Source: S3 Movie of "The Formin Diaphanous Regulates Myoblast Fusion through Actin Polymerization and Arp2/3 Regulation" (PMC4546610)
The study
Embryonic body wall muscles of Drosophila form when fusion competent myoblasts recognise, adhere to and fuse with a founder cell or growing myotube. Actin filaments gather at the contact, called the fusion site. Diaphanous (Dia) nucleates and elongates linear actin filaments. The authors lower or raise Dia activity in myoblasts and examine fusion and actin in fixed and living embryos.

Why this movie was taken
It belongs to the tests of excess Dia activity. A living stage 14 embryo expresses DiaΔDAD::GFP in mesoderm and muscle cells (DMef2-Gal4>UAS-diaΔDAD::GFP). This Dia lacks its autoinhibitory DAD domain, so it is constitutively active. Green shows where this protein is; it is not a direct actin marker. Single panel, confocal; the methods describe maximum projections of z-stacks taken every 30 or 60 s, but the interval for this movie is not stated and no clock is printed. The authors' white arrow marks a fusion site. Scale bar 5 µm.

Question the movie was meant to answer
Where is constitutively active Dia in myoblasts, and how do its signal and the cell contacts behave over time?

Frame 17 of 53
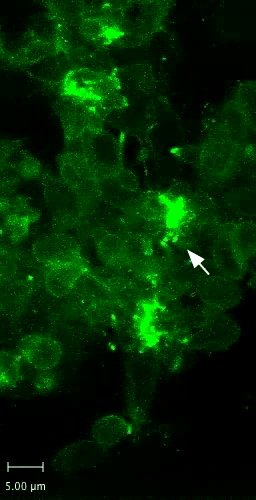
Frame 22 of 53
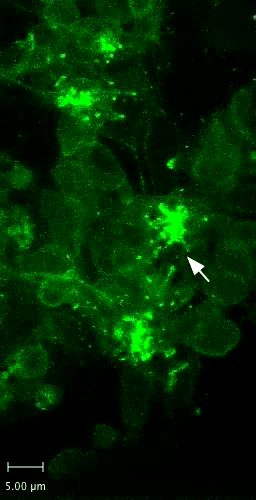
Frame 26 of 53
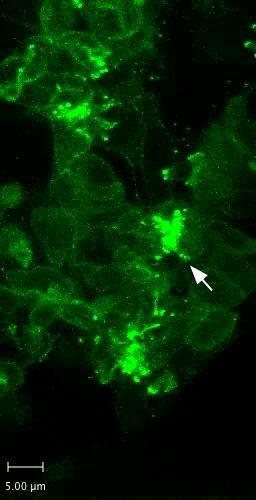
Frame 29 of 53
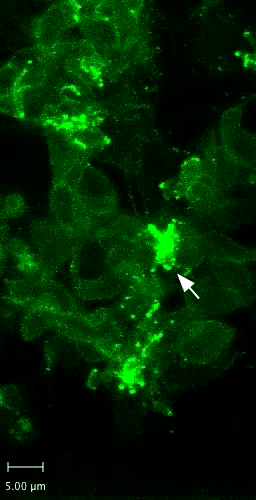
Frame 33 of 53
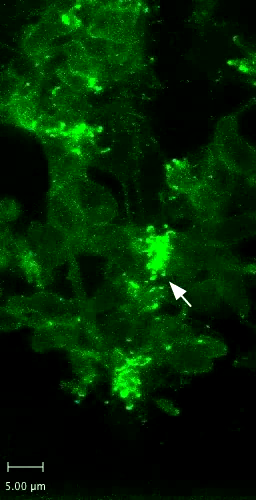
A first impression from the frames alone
A pair of fine Dia-lined threads runs for many frames onto the arrowed core, as if the core capped a dim, narrow cell. Seen: two thin, beaded, nearly parallel lines run from the distant cluster toward the arrowed core, clearest from about frame 21 to frame 38. They flank a strip with very little signal. In frames 24-30 the core carries two blunt prongs on the side facing these lines, and in frames 36-37 an extension of the core points along one of them. The elongated accumulation likewise tops a faint tapered column until about frame 31. The notes do not describe the lines. Inference: they may be the two edges of a Dia-poor process, possibly a myotube or founder cell, with the core at its end and the prongs being Dia spreading onto its two cortices. If so, the Dia would sit mainly at a tip or junction of a weakly expressing partner. Alternatives are retraction fibres, or two unrelated cell borders overlapping in the projection.

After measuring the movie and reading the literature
Two thin lines probably border a cell gap
Two faint parallel lines leading toward a bright spot of active Diaphanous in one fly embryo are real, but they look more like the edges of two neighbouring dim cells than the two sides of one narrow cell topped by the bright spot, which only depth-resolved images could settle.

What the lines are cannot be decided from this movie: it is one channel, projected through depth, without a membrane or cell-type marker. Everything below concerns one pair of lines in one embryo.

A permanently active, GFP-tagged Diaphanous outlines muscle precursor cells faintly and gathers brightly where cells touch. The first reader saw two thin lines running to the arrowed core and suggested that they were the sides of one narrow, Dia-poor cell with the core at its tip.

The lines are there. They are found in 22 of 22 frames from 19 to 40, about 1.6 um apart. Their median contrast is 15.4 and 6.9 grey levels; the same line displaced into dim tissue never exceeds 1.0.

They more probably border a gap. With blur fitted out, the strip between them (10.8) is closer to the dark gap on the left (8.9) than to the dim tissue on the right (16.6) in 21 of 22 frames. A clear dim cell in the same movie, the lower column, is 17-20 inside. Away from the core the strip fills in to 21-26, where two dim areas with nucleus-like ovals meet. Against this, the strip is brighter than the gap in 15 of 22 frames, and a cell holding little of the protein would also look dark. I put the gap at about 65%.

The core does not cap the pair neatly. The lines arrive 4.0 and 2.4 um to the left of its centre, so the left one misses it. Two prongs exist but lie 20 px apart, not 12, and only one is near a line; in frames 23-26 the core is X-shaped with arms on the far side too. The extension of frames 36-37 does lie near the right line, as the first reader said.

One part holds up. The lower cluster tops a tapered column about 3.5 um wide, filled in 10 of 10 frames measured and with two brighter edges. That is one case; whether it is a founder or myotube is untested.

The source paper already says that this protein lies at the membrane and at contacts (Fig 7B; S4D), that Dia at the fusion site is mostly on the fusion-competent side, and, in the figure of this experiment, displays thin cell outlines beside a bright cluster (Fig 5D). PMC4256407 reports filopodia with DiaDeltaDAD. What is left as new is the description of one pair of edges. The other two movies cannot test it.

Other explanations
1. One Dia-poor process between the lines, capped by the core (first reader), about 17%. FOR: constant spacing; strip above the left gap in 15 of 22 frames; left prong and frame 36-37 extension near the right line. AGAINST: left line misses the core, prong spacing 20 against 12 px, X-shaped core; strip darker than the known column.
2. The left line alone is a tether or retraction fibre, the right a cell edge, about 12%. FOR: beaded, dark on both sides. AGAINST: continuous with a cell edge at its upper end. It persists for 22 of 22 frames; lifetimes of other protrusions were not measured, so persistence is weak evidence.
3. Borders at different depths overlapping in projection, about 6%. FOR: maximum projection. AGAINST: lines keep their place relative to the core (SD 1.4 and 2.0 px), weak because all tissue drifts together.
4. Noise or compression: rejected by the displaced-line null.

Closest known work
PMC4546610 (source, opened): same protein at membranes and contacts, thin outlines beside a cluster in Fig 5D. Left as new: only the description of this one pair of edges. 
PMC4256407 (opened), nearest other paper: Dia in the focus and along and at the tips of FCM filopodia; DiaDeltaDAD in FCMs reduces foci and doubles filopodium frequency. Differs: pharyngeal muscle, no long paired lines. 
PMC6127725 (opened): lateral transverse myotube tips with filopodia; no Dia. 
PMC5047678 (title and opening of abstract only): junction dissolution in myoblast fusion.

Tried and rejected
First core tracker followed the white arrow; redone with the arrow masked. First noise null spoiled by a bright spot; redone with a displaced line. My assumption that blur brightens the strip was untested at first; a fitted blur model lowers it only from 12.5 to 10.8, and not below the gap. Two-to-two match of prongs and lines failed. No pair in S1 or S2, neither comparable. Searches for thin founder cells with attached clusters and Dia in filopodia gave nothing closer.

